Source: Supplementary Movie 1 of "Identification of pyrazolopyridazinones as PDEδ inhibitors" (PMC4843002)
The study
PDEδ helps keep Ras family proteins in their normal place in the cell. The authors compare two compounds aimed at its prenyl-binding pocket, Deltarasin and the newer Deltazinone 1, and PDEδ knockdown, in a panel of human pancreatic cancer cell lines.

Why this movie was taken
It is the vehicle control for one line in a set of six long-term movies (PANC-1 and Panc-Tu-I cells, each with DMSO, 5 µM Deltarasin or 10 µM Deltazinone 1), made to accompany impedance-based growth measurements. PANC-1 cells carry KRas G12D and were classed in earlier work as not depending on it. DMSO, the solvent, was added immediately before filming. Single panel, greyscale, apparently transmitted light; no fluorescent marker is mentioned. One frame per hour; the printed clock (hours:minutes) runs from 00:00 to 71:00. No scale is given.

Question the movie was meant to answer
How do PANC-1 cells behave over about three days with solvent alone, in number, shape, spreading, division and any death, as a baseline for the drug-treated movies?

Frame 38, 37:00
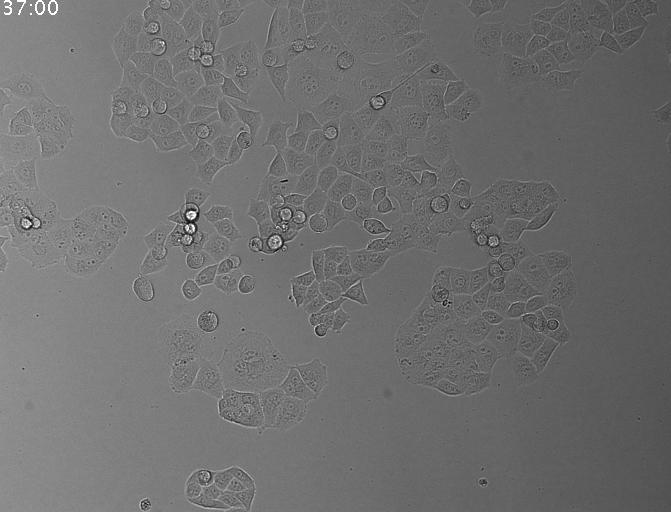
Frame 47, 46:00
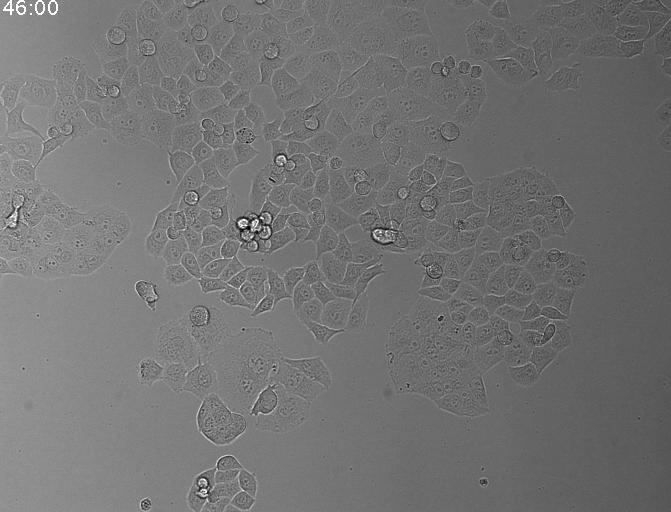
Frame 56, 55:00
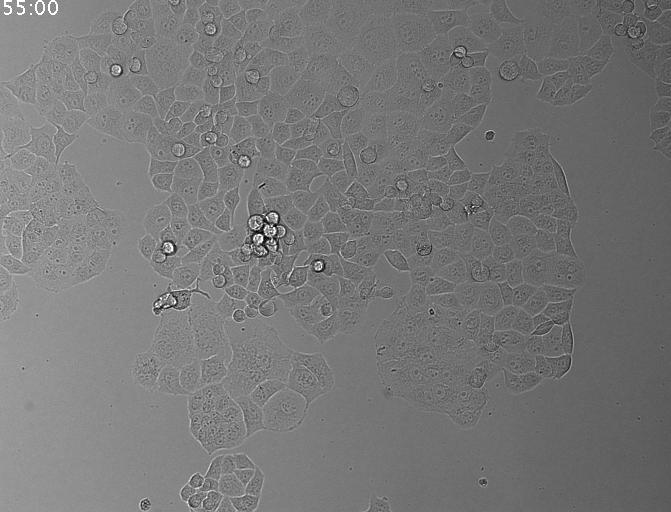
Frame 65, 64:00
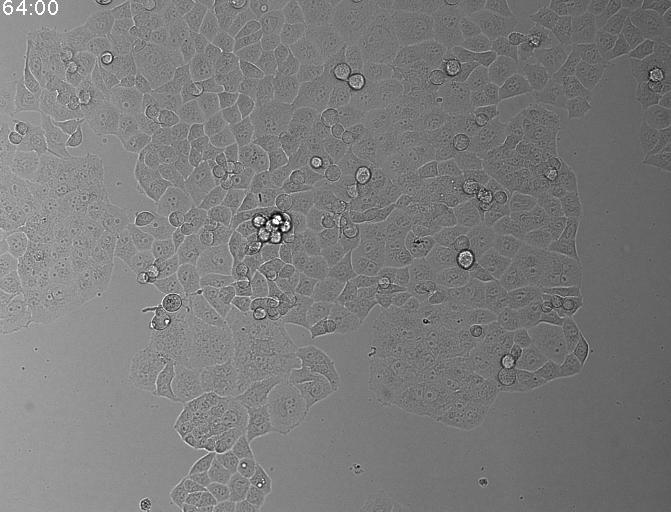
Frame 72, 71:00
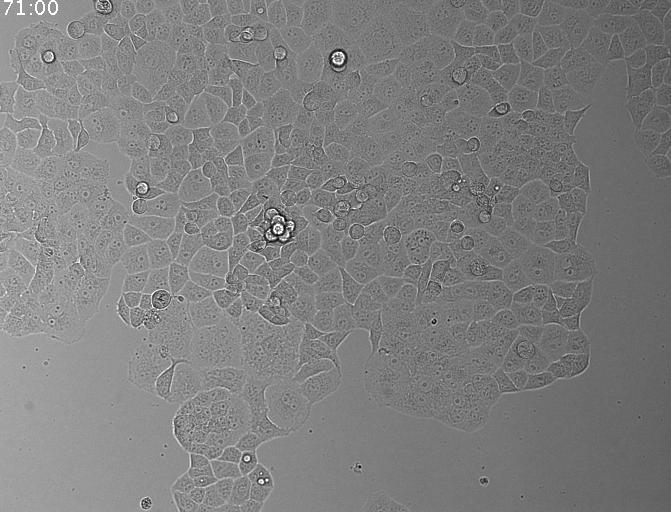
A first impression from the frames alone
Refractile cells hold one nearly fixed site for about 37 h, organised as a rosette from 46:00. Seen: bright cells occupy almost the same place from about 34:00 and form a compact rosette from 46:00 to 71:00, at times a ring around a central cell, while neighbours below divide and flatten. A bright group sat a little further up and right from about 08:00 to 30:00, so it may be older. Known: detached epithelial cells often die by anoikis, and tumour cells can resist it. Inference: a living, cell-to-cell adherent cluster above the sheet, a site where extruded cells collect, or uncleared dead cells. It neither disperses nor visibly fragments as a whole.

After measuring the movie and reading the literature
Round cancer cells cluster atop their own sheet
In one film of solvent-treated pancreatic cancer cells, about six to nine rounded cells gathered at one spot, apparently on top of the growing sheet, and stayed together as a shifting clump for about 25 hours; whether they were alive was not tested.

What cannot be settled comes first. No dye, no focus series and hourly frames mean that viability, height above the sheet and the origin of each cell are untested.

What is seen: the solvent-control PANC-1 film holds one long-lived clump of bright, rounded cells. One pixel region is refractile without a break for the last 38 h, while no other site in that film exceeds 12 h. The description needs correction. In frames 35-45 there is only a loose, wandering set of one to a few bright cells. The compact clump forms at about 45-46 h, holds roughly six to nine cells, and lasts about 25 h. A ring around a central cell is clear for only a few hours. Groups of four or more bright cells occur in 28 of 72 frames, each beyond chance placement, but come from only about three sites.

Artefacts do not explain it: dust moved by 2 px or less, no neighbouring frames are duplicates, and the clump changes far more than a dust speck. The fixed position is not special either, since the sheet there moves only about 2 px/h.

What the cells are is inferred. An earlier group of about six loosened to two or three within hours. In the Deltarasin film a rosette of eight to ten cells broke up, and another group rode along with its colony. In the Deltazinone film a group of three or four rounded cells, at a free edge and not on the sheet, flattened again. These favour loosely attached, mostly living cells that stick together for a time. Against this, no member of the late clump (0 of about six to nine) respread or divided, one turned dark and grainy, debris was nearby, and no other PANC-1 film has a compact clump lasting 25 h. The automatic count found no groups of five or more in either drug film, but it also missed the Deltarasin rosette seen by eye. Dead cells remain possible, and no treatment effect is claimed.

The paper does not mention such clumps; Figure 3 and Supplementary Figure 3 plot impedance only. Spontaneous rounding, detachment around division, survival and reattachment are known in other adherent lines (PMC8124513), and PANC-1 makes grape-like spheres when attachment is prevented (PMC6659675), but did not aggregate on HEK293T cells (PMC6057455). What is left as new is one small resident group in one film: a new case of a known kind.

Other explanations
1. Uncleared dead or dying cells, about 23%. For: one dark grainy member in frames 61-72, debris at frames 35-38, no respreading. Against: most members stay smooth, round and bright without visible blebbing for about a day. Corpses jostled by the sheet could also rearrange, so this is not excluded.
2. A stable, living, anoikis-resistant micro-spheroid as a distinct state, about 9%. For: compact for 25 h, partly stacked. Against: numbers fluctuate, other clusters loosen, and viability is untested.
3. Constant turnover of ordinary mitotic cells, about 3% for frames 50-72: 86% of links are under 6 px, but the linking forces matches, so this is weak. It is likelier in frames 35-45.
4. Artefact (drift, fixed debris, repeated frames): excluded by checks. Sharpness rises through the film, so brightness trends are not used.
5. Solvent effect: not testable without an untreated film. The stronger count in the solvent film than in the drug films is one film per condition, with differing contrast and a known undercount, so no treatment effect is claimed.

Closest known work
Nearest: PMC8124513 (opened). In SW620, C33a and HeLa, rounded cells spontaneously leave the adherent layer, mostly during or just after division; many are viable and can reattach. Same: rounded cells coexisting with an adherent layer in ordinary culture, with time-lapse. Left as new: the line, and a group resident at one site on the sheet for about 25 h instead of mostly single floating cells.
PMC6659675 (opened): PANC-1 forms a sheet in 2D and grape-like spheres on ultra-low-attachment plates; it says rosette-like appearances were not seen in PANC-1 in 2D (there the term describes colonies of spindle-shaped cells). Differs: low attachment was needed.
PMC6057455 (opened): some pancreatic lines form anchored aggregates on HEK293T cells, but PANC-1 did not. Differs: foreign feeder layer; it counts against a robust aggregate state.
PMC11659824 (opened): cadherin 23 and viability of pancreatic lines in floating culture; related only.
Not opened, abstract openings only: PMC6137025 (multicellular detachment in ovarian cancer) and PMC7614879 (Ras and respreading after mitosis).

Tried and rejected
Automatic counts undercount overlapping cells; in a check the known rosette in Movie 3 was missed, so low counts in the drug films are not evidence of absence. A first contrast mask merged the cluster with neighbours late in the film and was replaced. Refractile totals are not compared between films because contrast differs. Chance placement shows grouping beyond random position, but not its cause: sister pairs and crowding are not in the null model. Optical flow is approximate. Tracing cells back from frame 46 failed at hourly frames. A treatment effect was not claimed: one film per condition.

